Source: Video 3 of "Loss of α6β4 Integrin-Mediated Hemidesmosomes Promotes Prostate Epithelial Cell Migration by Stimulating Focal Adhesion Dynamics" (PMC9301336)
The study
The authors ask how hemidesmosomes, anchoring adhesions built from α6β4-integrin, relate to cell migration and focal adhesions in human prostate epithelial cells. They compare benign RWPE1 and malignant PC3 cells with CRISPR derivatives lacking the α6- or β4-integrin subunit.

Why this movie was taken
It belongs to the single-cell tracking set, one movie per cell variant. The file has no descriptive caption or label; from the order in which the paper lists the variants it is probably RWPE1 β4-integrin knock-out, but this is not certain. Cells were seeded sparsely on fibronectin-coated plastic, left about 15 h to settle, then filmed at 37°C and 5% CO2. Single-panel phase contrast, 10x objective, no fluorescent marker; one image every 2 min for 3 h (91 frames). No clock or scale bar is visible in the frames supplied.

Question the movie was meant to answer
How do individual cells of this variant move when sparsely plated, in speed, path and direction, and what do their shape and edges do?

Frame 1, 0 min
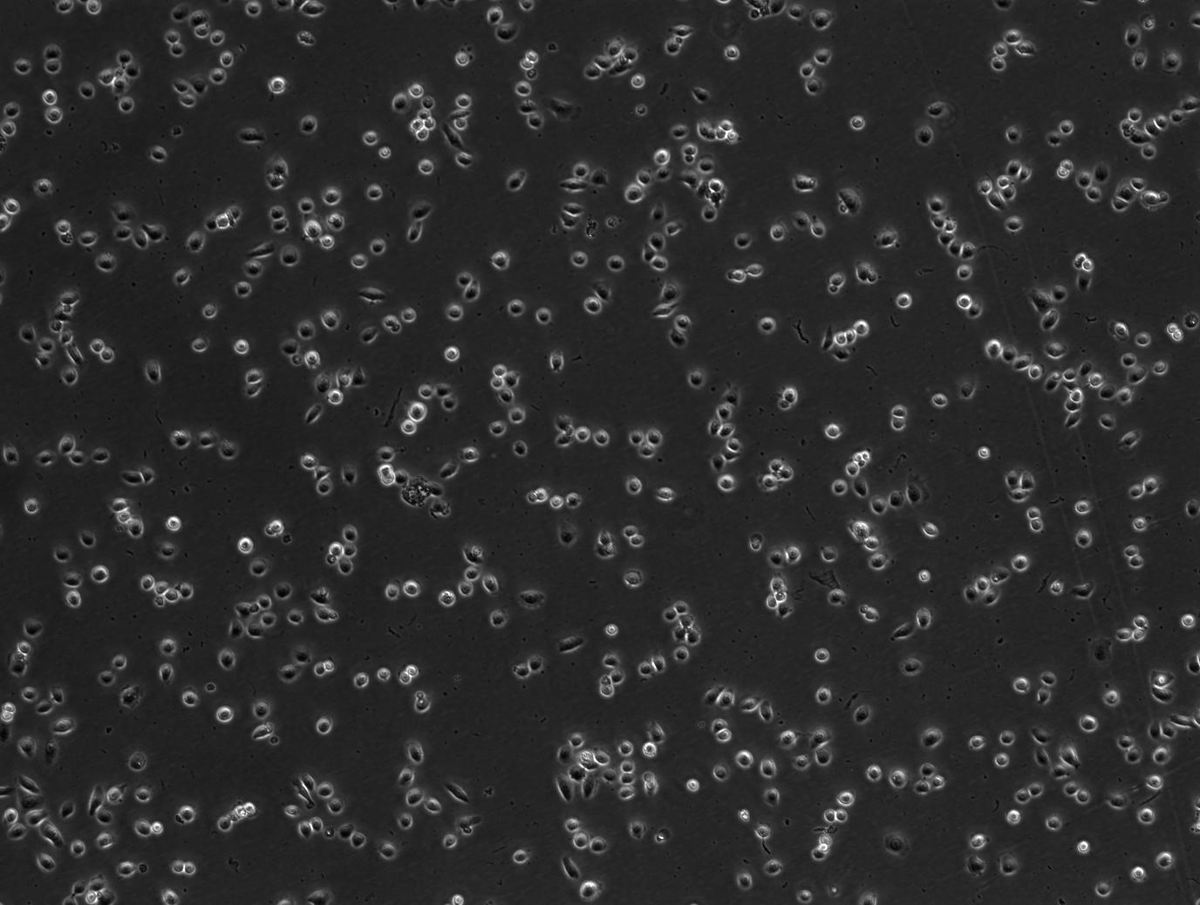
These are prostate epithelial cells, probably RWPE1 lacking β4-integrin, about 15 h after sparse seeding on fibronectin. Such cells normally hold the substrate in two ways. Focal adhesions, built on β1- and αv-integrins, bind fibronectin and couple it to contractile actin, so they supply traction. Hemidesmosomes use α6β4 to bind laminin, which epithelial cells can secrete themselves, and tie it through plectin to keratin filaments, which stabilises anchorage. If β4 is missing, hemidesmosomes cannot assemble, and α6 can pair only with β1. The movie asks how cells then move, when adhesion and traction rest on the actin-linked system.

At the start, the population is attached but unevenly spread. Many cells are compact and round to oval, with a dark body and a thin bright rim. A minority are rounder and strongly refractile, so they are tall and weakly spread, perhaps mitotic or loosening. Others are spindle-shaped, which suggests an axis of polarity, but few show a broad lamella at this magnification; thin ones could escape detection. Many cells sit alone, while others touch in pairs, short chains or small clusters, where contacts could constrain their paths. One dark, granular clump looks like dying cells. Speed and persistence cannot be judged from a single frame.

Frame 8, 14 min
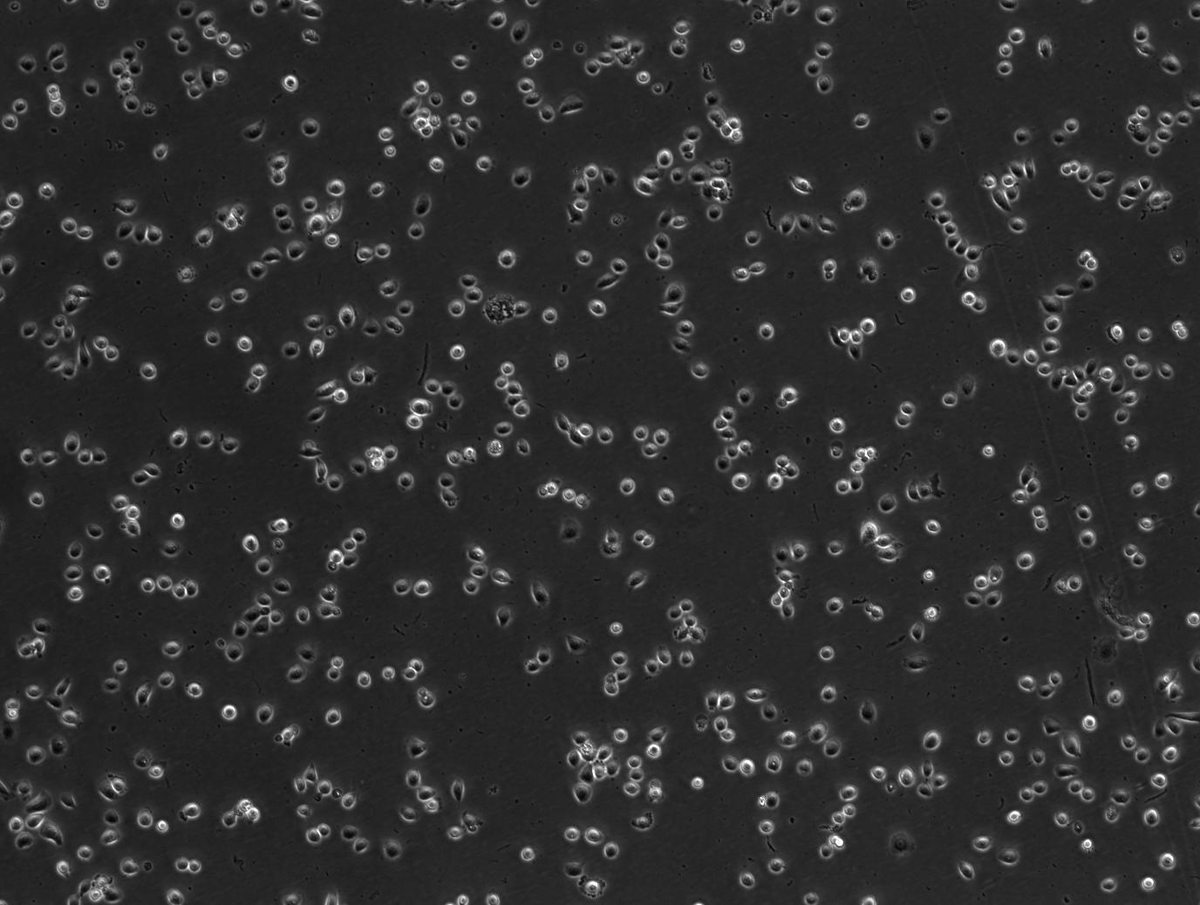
Most attached cells hold their ground while a subset reshapes and creeps. Once the small shared shift of the field is discounted, a typical cell moves about a quarter of its diameter in 14 min and almost none exceeds one. This fits adhesion that holds the cell body while protrusion converts slowly into travel; the interval is too short to measure persistence.

One refractile cell is already dividing. It is elongated at 0 min and a dumbbell by 4-6 min, as expected if an actomyosin ring is pinching a cell rounded for mitosis. The two halves then become irregular and blebbed and stay pressed together at 14 min, so separation is not yet secure.

Elsewhere shape is more labile than position. Several spindles shorten, turn or bend, and one isolated spindle contracts into an oval while advancing by less than its own length. That would fit actomyosin pulling in a cell end whose focal adhesions are releasing, but neither is visible here. Displacements share no common direction.

The granular clump glides about twelve cell diameters past attached neighbours, so it is a loose aggregate, possibly dead cells, carried passively rather than migrating.

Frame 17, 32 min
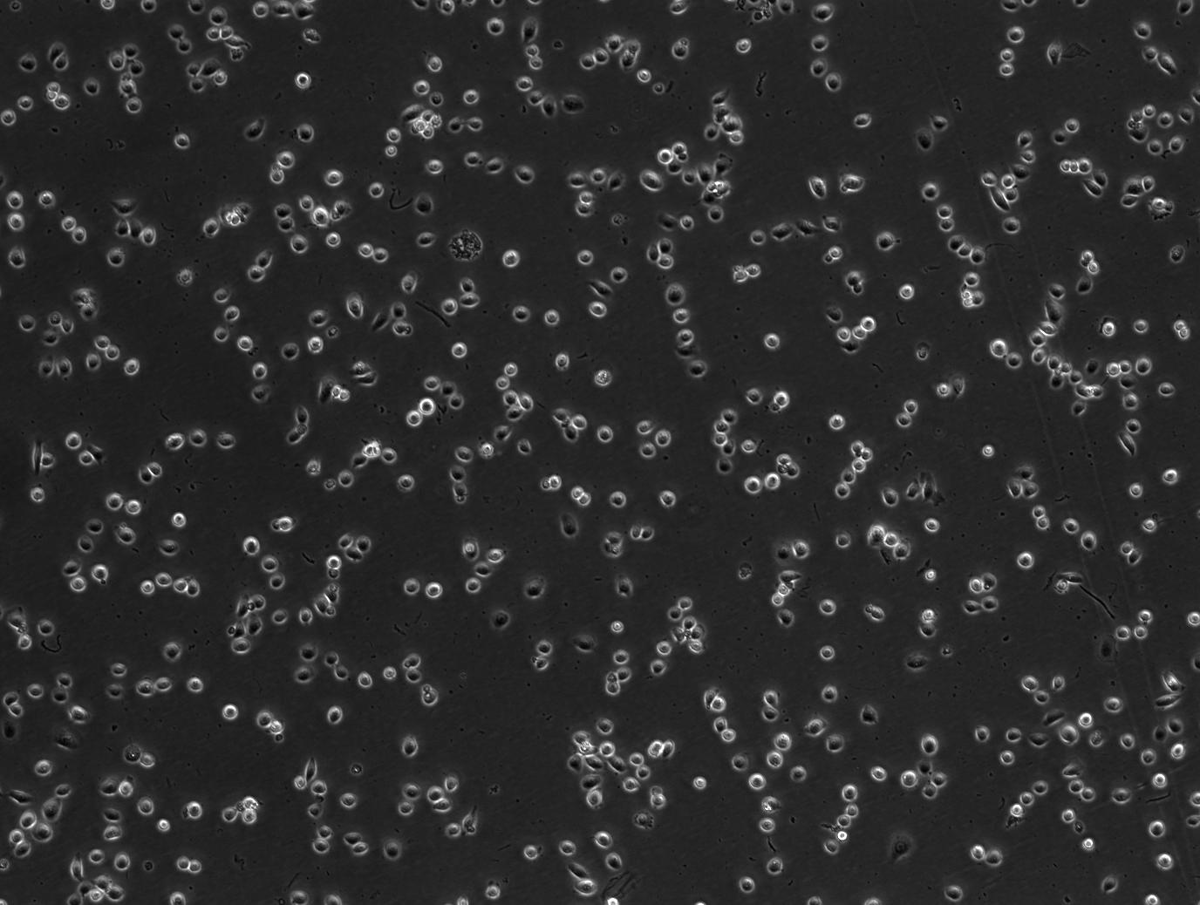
The attached cells continue a local, exploratory motility, and some of it builds or rearranges contacts. In one staggered column, the cells straighten into single file and the gap to the end cell narrows. Elsewhere a lone round cell and three near-aligned cells become a loose chain. These moves are gradual, as expected if adhesions form and release in small steps. Cell-cell contact or tension may help hold the chains, but chance encounters could also form them.

A refractile round cell beside a spread neighbour divides: it elongates at 26 min, furrows at 28 min and is two small bodies by 30 min, still paired at 32 min. Some of the bright spheres are therefore mitotic cells rather than poorly attached ones.

Most compact cells keep their place, and those that travel share no heading. A few nevertheless keep their own direction: two have now moved nearly two diameters from their 0 min positions.

A small round body, smaller than a cell, leaves the side of a bright cell at 22-24 min and moves about four diameters while its neighbours stay put, so it is probably debris or a dying fragment drifting. The granular clump also drifts on.

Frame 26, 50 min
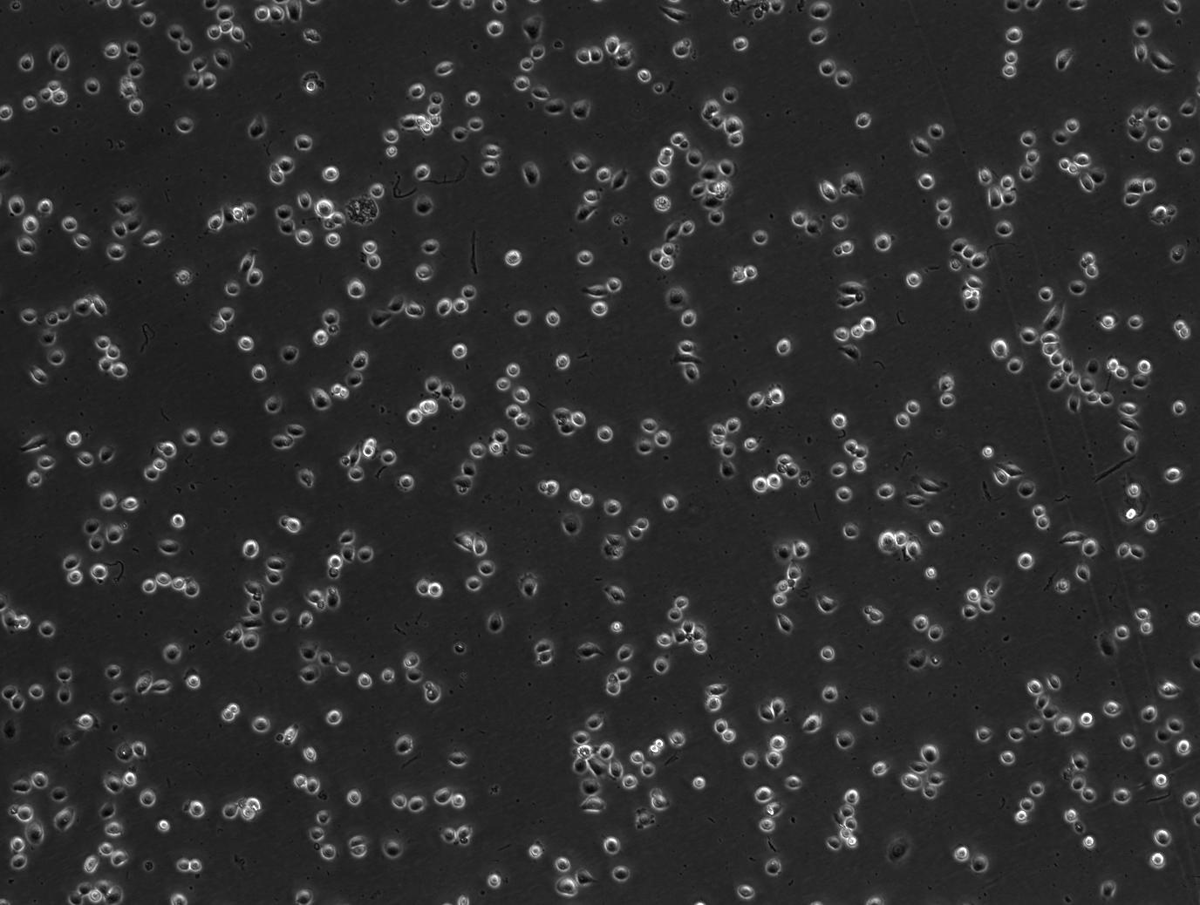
The cells keep rearranging locally, and the contacts formed earlier prove changeable. In a loose row of single cells, two close up, touch, and swivel from side by side to stacked, while the cell at the end stays separate and elongates. In the single-file column, two middle cells now lie across the file and a gap has opened behind the leading pair, so contact there has not locked in a shared axis. Elsewhere one cell draws out into a tapered spindle from about 44 min while neighbours lie beside it.

Where cells touch, direction thus changes within minutes, probably because protrusion shifts between edges or contact redirects polarity. Cells with more space can hold a course: one elongated cell has crept about 2.5 diameters along much the same heading since 0 min. Without a comparison none of this can be assigned to β4 loss.

Two more refractile spheres divide, one elongating at 34 min and paired by 38-40 min, the other paired by about 40 min.

The granular clump drifts quickly until 36 min, then stalls beside attached cells, consistent with loose material snagging.

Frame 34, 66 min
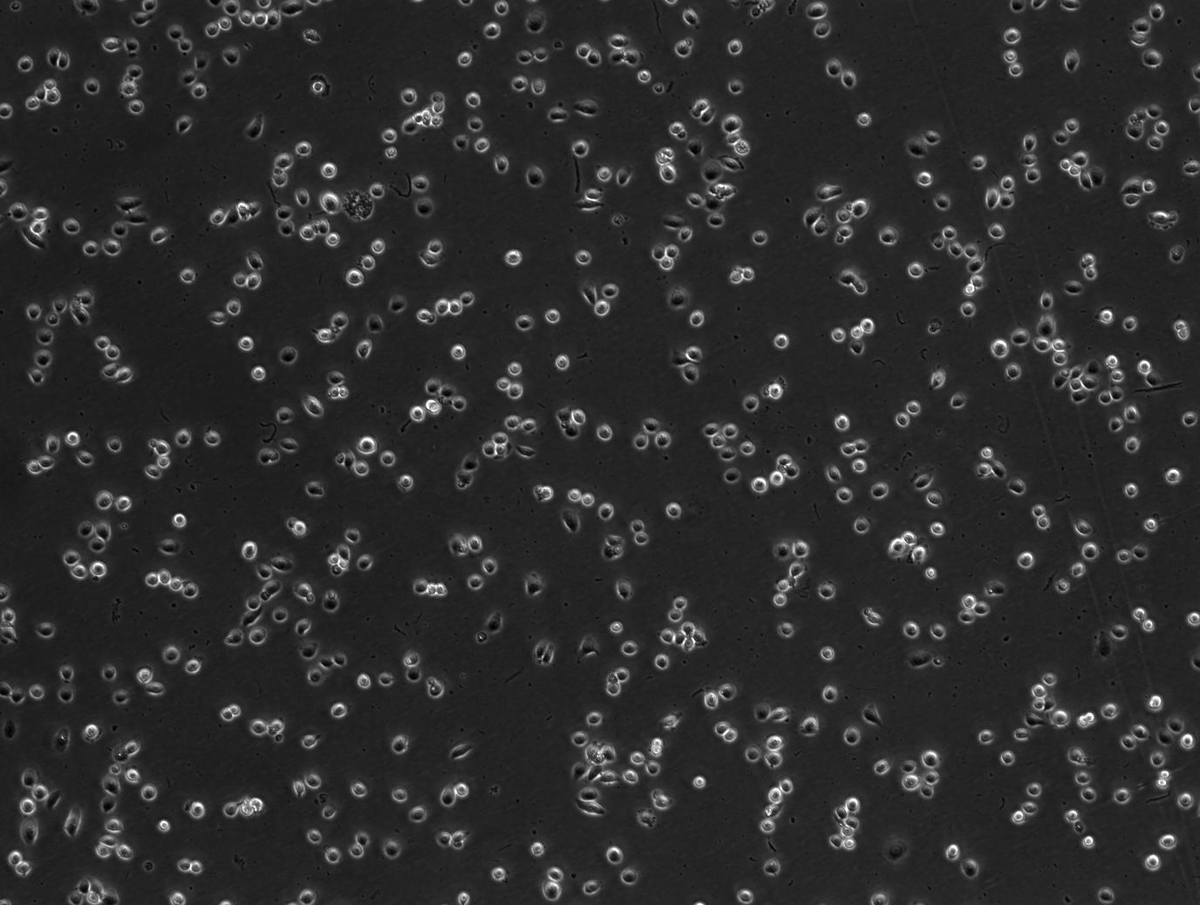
Cells are dividing while groupings break up and re-form. At least three refractile spheres furrow in this interval: one elongates at 54 min and is two bodies by 58 min, and two others pinch at 64-66 min. Each holds its place as it does so, as expected of cells rounded for mitosis with an actomyosin ring closing. One division seems to run backwards: the blebbed pair that began splitting at 0 min draws back together, and by 54 min forms a single rounded cell larger than its neighbours. The furrow probably regressed, which would leave two nuclei in one cell, though nuclei are not visible and one body lying over the other is a weaker alternative.

The long diagonal chain holds together for about 10 min, then a gap opens: the lower cells gather into a compact clump, while the tapered spindle at the upper end shortens and thickens beside its nearest neighbours. A weak junction yielding under opposed traction would explain this, as would cells simply steering apart.

Most isolated round cells still hold position, so motility remains unequal between cells. The granular clump stays where it snagged, supporting the view that it moved passively.

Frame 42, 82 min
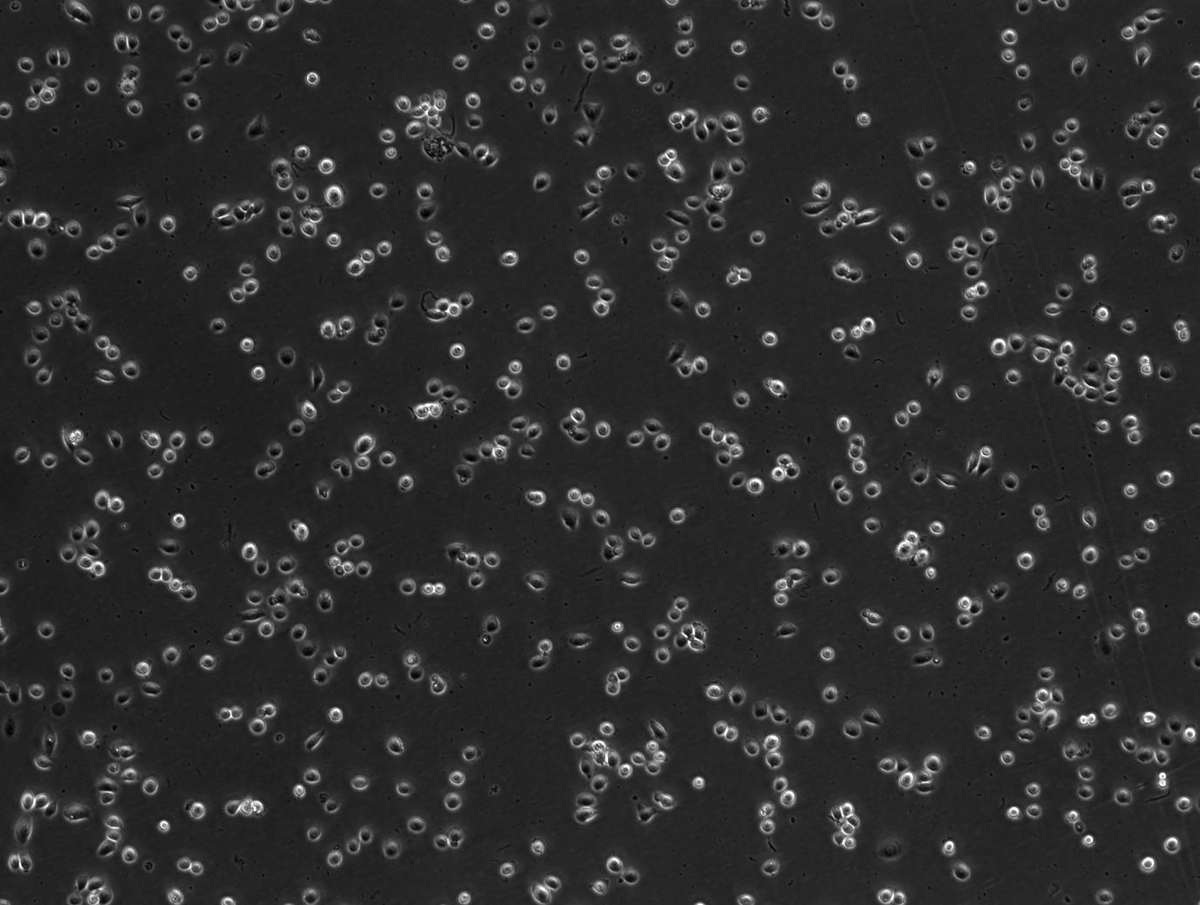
The cells go on converting traction into approaches and turns. A spindle cell beside two dark, flattened neighbours creeps toward them and shortens into an oval; most of the gap closes by 74 min, leaving a loose file of three. In another trio, the spindle lying beside two round cells rounds up abruptly between 70 and 72 min and then moves off, while a different round cell closes on the pair to make a short column by 78-82 min. A snap from spindle to sphere within 2 min fits actomyosin recoil once an end lets go. The opposite change occurs too: one spindle broadens into a dark triangle at 78-82 min, suggesting that it is spreading edges in several directions.

Two more round cells divide, one between 68 and 70 min and one at 70-72 min, and their daughters stay side by side.

Most compact cells keep their place and there is no common heading, but a few sustain their own: one spindle-to-oval cell is now about 3.6 diameters from its 0 min position along a fairly straight path.

The granular clump's snag proved temporary. It slides away after 68 min, covers about five cell diameters, then slows against another cell group, again by passive drift.

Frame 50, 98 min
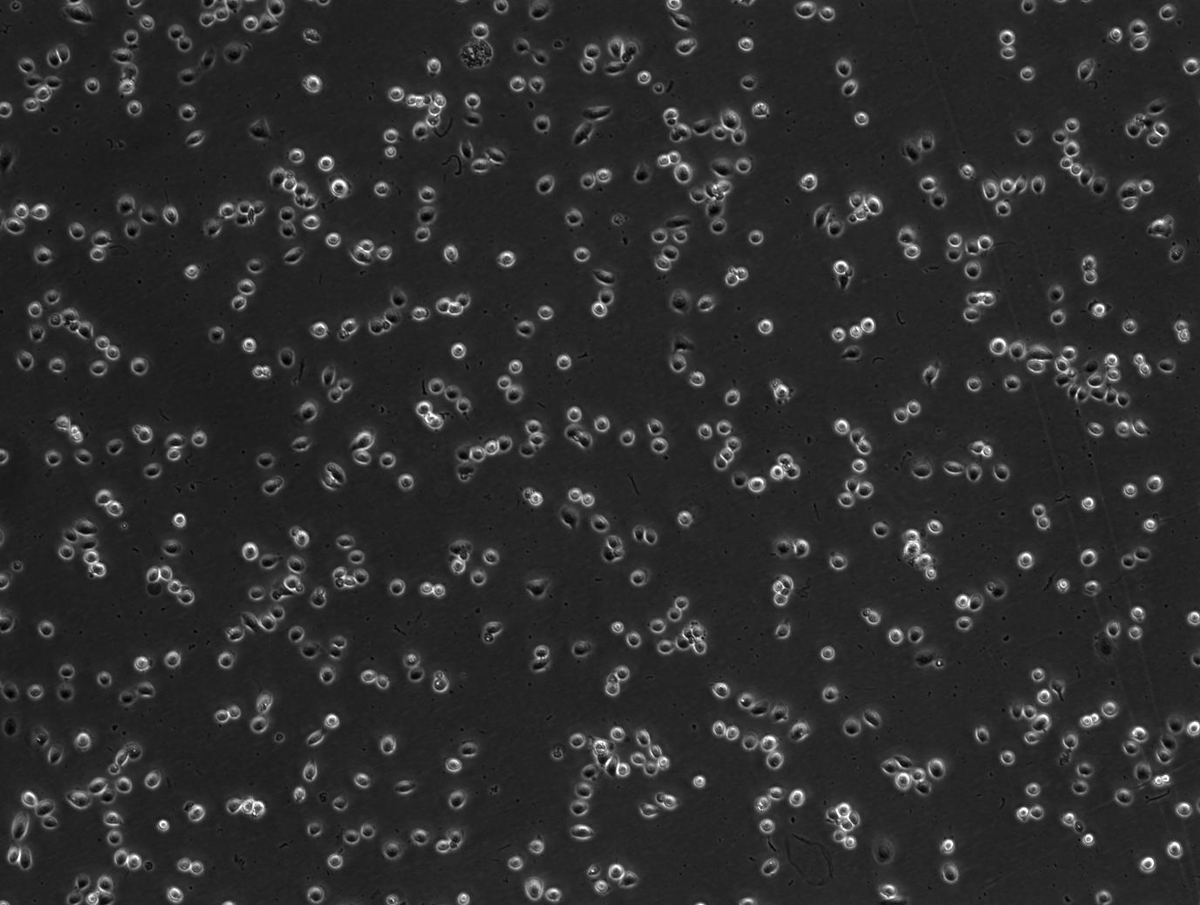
Another refractile round cell divides. It stays a single sphere, holding its place, until about 90 min, turns slightly oval at 92 min, furrows at 94 min and by 96 min is two small bodies pressed together, still paired at 98 min. That speed fits cytokinesis, with an actomyosin ring pinching a cell that had already rounded for mitosis. The daughters of the divisions before it also stay rounded and paired well after splitting, so respreading is slow here and many bright, stationary spheres are probably in or just past mitosis.

Nearby, the contractile pattern repeats. A thin spindle shortens and thickens by 90-94 min, then swings in beside a neighbouring pair to make a trio, and a flattened spindle in another group rounds up. Contacts also loosen: two adjoining cells separate by about a diameter while keeping to the same row, which suggests weak or short-lived adhesion between them. Most other cells stay local and share no heading.

The granular clump drifts about six diameters, mostly before 88 min, again passively.

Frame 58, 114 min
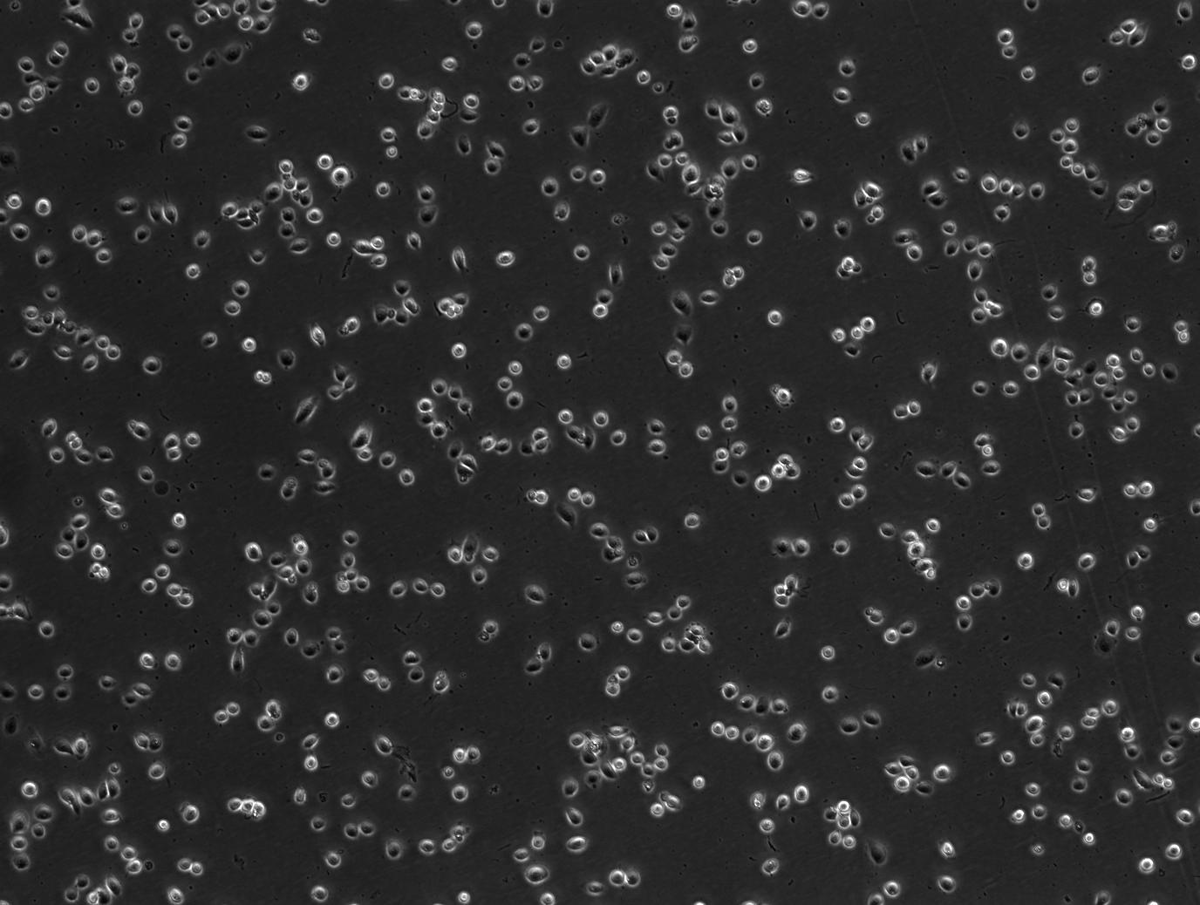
The cells keep switching between elongated and contracted shapes, and neighbours do so out of step. One isolated oval draws out steadily into a long spindle by 112 min with its centre almost fixed, so protrusion probably extends opposite ends without one rear yielding. In a diagonal group, several slanted spindles shorten and round while the cell at its lower end stretches from about 104 min. Elsewhere a spindle lying against a round cell holds its length until about 108 min, then rounds up near the cell below. This asynchrony suggests each cell sets its own balance of protrusion, contraction and adhesion, rather than following a shared cue.

A tight row also opens as two of its cells swivel and a gap appears, so contact remains reversible. Most compact cells still stay local.

The granular clump leaves the field by 108 min, and a dark disc later glides about six cell diameters in a similar direction past stationary neighbours, probably carried by the same medium flow.

